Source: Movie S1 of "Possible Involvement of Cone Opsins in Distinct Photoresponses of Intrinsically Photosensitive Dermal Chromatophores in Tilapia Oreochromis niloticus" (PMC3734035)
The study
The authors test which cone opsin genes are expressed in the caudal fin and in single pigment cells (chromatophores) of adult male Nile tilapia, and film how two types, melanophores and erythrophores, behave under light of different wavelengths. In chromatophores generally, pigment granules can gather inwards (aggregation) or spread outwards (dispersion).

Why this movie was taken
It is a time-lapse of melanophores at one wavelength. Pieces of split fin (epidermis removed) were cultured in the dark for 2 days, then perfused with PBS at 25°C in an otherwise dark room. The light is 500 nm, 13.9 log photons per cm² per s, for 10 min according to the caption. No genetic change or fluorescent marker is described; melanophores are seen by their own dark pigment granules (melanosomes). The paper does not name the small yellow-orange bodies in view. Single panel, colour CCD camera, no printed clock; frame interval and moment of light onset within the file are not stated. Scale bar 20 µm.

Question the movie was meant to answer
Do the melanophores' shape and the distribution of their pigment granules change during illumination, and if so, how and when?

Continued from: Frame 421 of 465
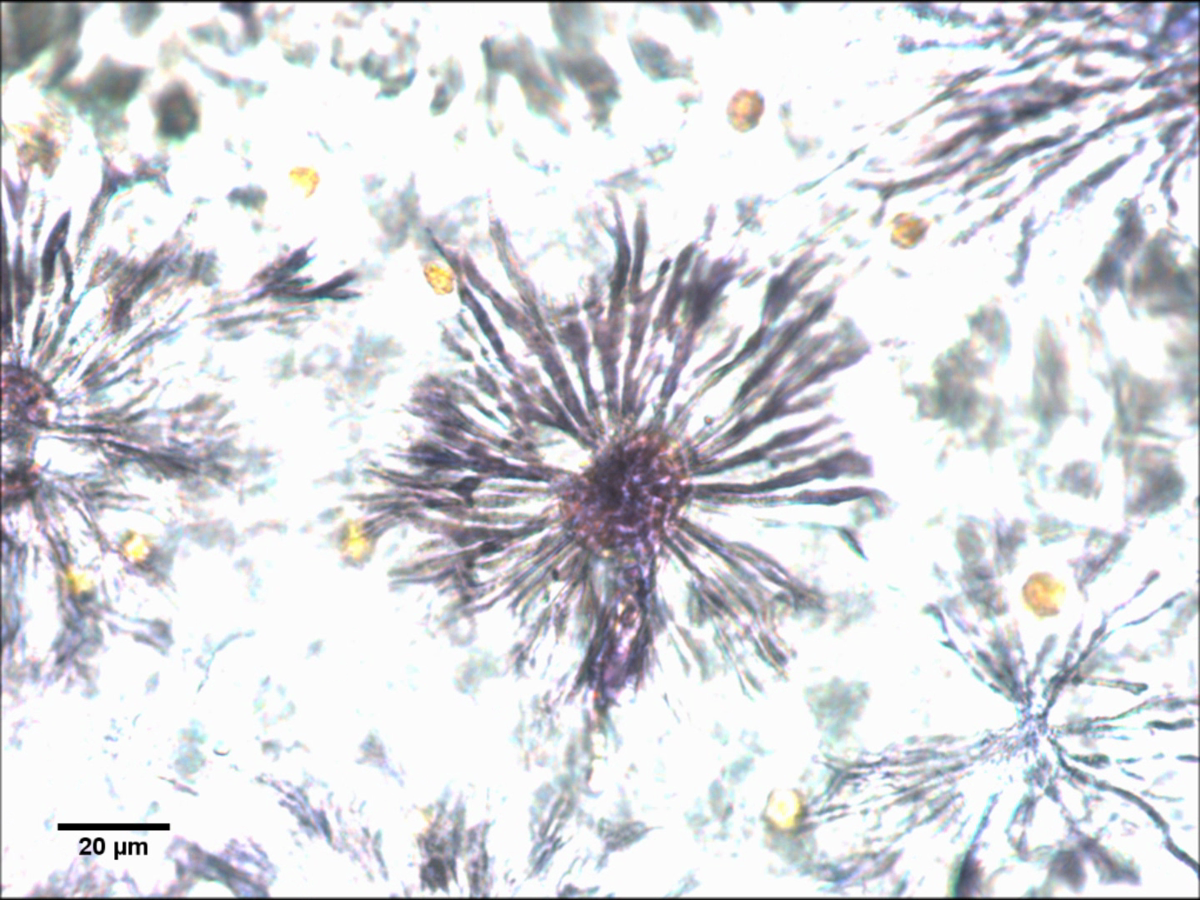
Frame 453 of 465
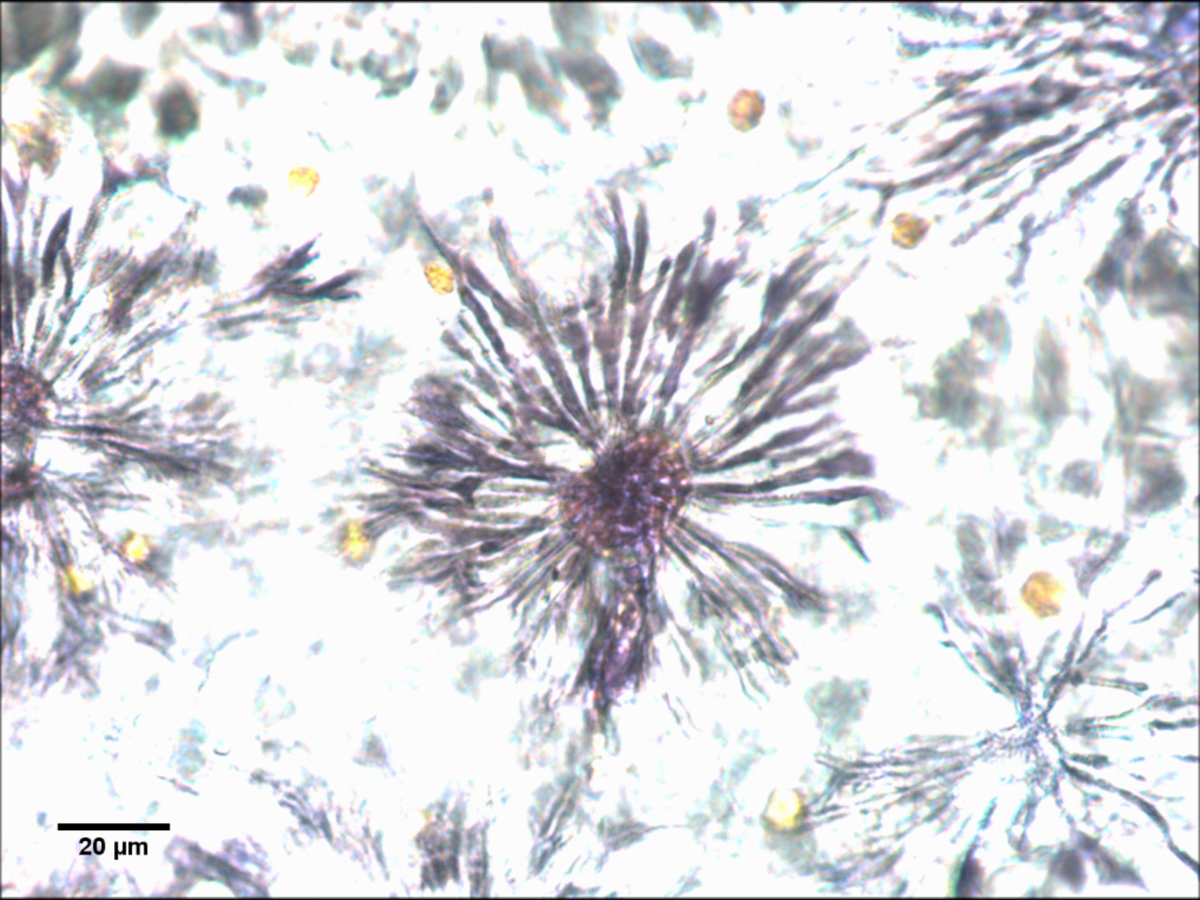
The melanophores are close to their widest spread so far, and the outward bias still holds, now mostly shifting melanosomes within processes already in use. This interval is about half as long as the earlier ones, so small gains alone do not prove slowing. In the central cell, the point past the yellow-orange body advances another 2-3 µm and the right-hand tip gains about 1 µm. Ahead of one upper-left ray, a small clump of pigment gathers about 5 µm beyond the tip, at the end of a thread that was barely visible before, so melanosomes have probably run ahead along a branch too fine to see. One right-hand ray pales next to the core while its outer end stays dark, so melanosomes are probably leaving that stretch faster than the core refills it. This fits my view that entry into the rays, more than the total pigment store, limits this cell, since its paler core still holds dense pigment.

The isolated streak holds its place, as does the left-hand cell's long process, and the neighbouring cells are nearly static. No pigment visibly retreats. Dispersion during the recording is clear, but without light onset or a dark control, this movie alone cannot show that 500 nm light caused it.

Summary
Melanophores darken skin by spreading melanosomes outward through branched processes. In fish generally, kinesin drives this along microtubules, favoured by high cAMP (PMC9693263), with actin and myosin helping; none of these is visible here. No clock is shown, so times are frame numbers. The file holds 31 distinct images, each repeated for about 15 frames; if they span the stated 10 min, they are 20 s apart.

All the melanophores dispersed pigment, from the first fresh image onward. The central cell widened from about 40 µm (frame 1) to 54 (61), 62 (121), 82 (241), 90 (361) and roughly 95 (453). Spread was fastest in the first half. Blunt lobes became slender, separated rays, while the core turned mottled and paler from about frame 121, so existing melanosomes were probably redistributed. The core ended about as dark, on average, as the densest ray segments.

Rays advanced unevenly, pausing and restarting. The left-hand cell sent pigment about 36 µm along one process by frame 181. The lower-right cell, already branched with a thin centre, drove pigment about 15 µm past an orange body by frame 61, then advanced only at a few tips while its centre paled. No net retreat was visible. By frame 453 most movement was within territory already reached.

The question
The movie answers this partly. Melanosome distribution clearly changes: pigment disperses from compact lobes into long rays, mainly between frames 1 and 241, then more slowly through frame 453 (compare 1, 121, 241, 361 and 453). Dispersion is under way by frame 16, with no visible lag. The visible outline expands and becomes star-like, but the cell's true shape is unresolved because membrane without pigment gives no contrast. Melanosomes filling existing processes is likelier than process growth. "How" is answered as net outward transport; motors and cAMP are inferred. "When" is known only in frames, without light onset. Cause is not shown: there is no dark control or other wavelength here, and colour bright-field imaging probably adds visible light of its own. A direct light effect is plausible, because tilapia erythrophores in split fin disperse at 460-600 nm (PMC3925314) and rainbow trout smolt melanophores at 420-600 nm (PMC4232760).

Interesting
1. Rays pause independently. The central cell's club-ended ray led by frame 121, stalled, then loosened by about frame 391. Melanosomes may jam where processes narrow or tracks change. The pause is clear, the cause a guess. Label membrane and microtubules while tracking melanosomes.

2. Pigment clusters become almost separated from their source: a streak at the lower right of the central cell, a clump ahead of one upper-left ray (from frame 436) and the left-hand cell's distal pigment. Local transport may outpace supply from the cell body. I am fairly confident of the separation, less of the reason; pigment leaving focus could contribute. Test with focal stacks, a membrane dye and microtubule disruption.

3. Cells start differently: the central cell is compact, the lower-right already branched. They may differ in basal cAMP, residual nerve input or opsin expression. The difference is clear, its origin unknown. Record each cell before light, with nerve signalling blocked and a cAMP sensor, repeat in darkness, then test its opsin transcripts.

4. The orange body beside the lower-right cell broadens from about 35 to 58 µm² by frame 91, then returns to about 40 by frame 301. It may be an erythrophore that disperses and regathers, or passing melanophore processes may blur its edge. Film isolated orange cells in focus under the same light.

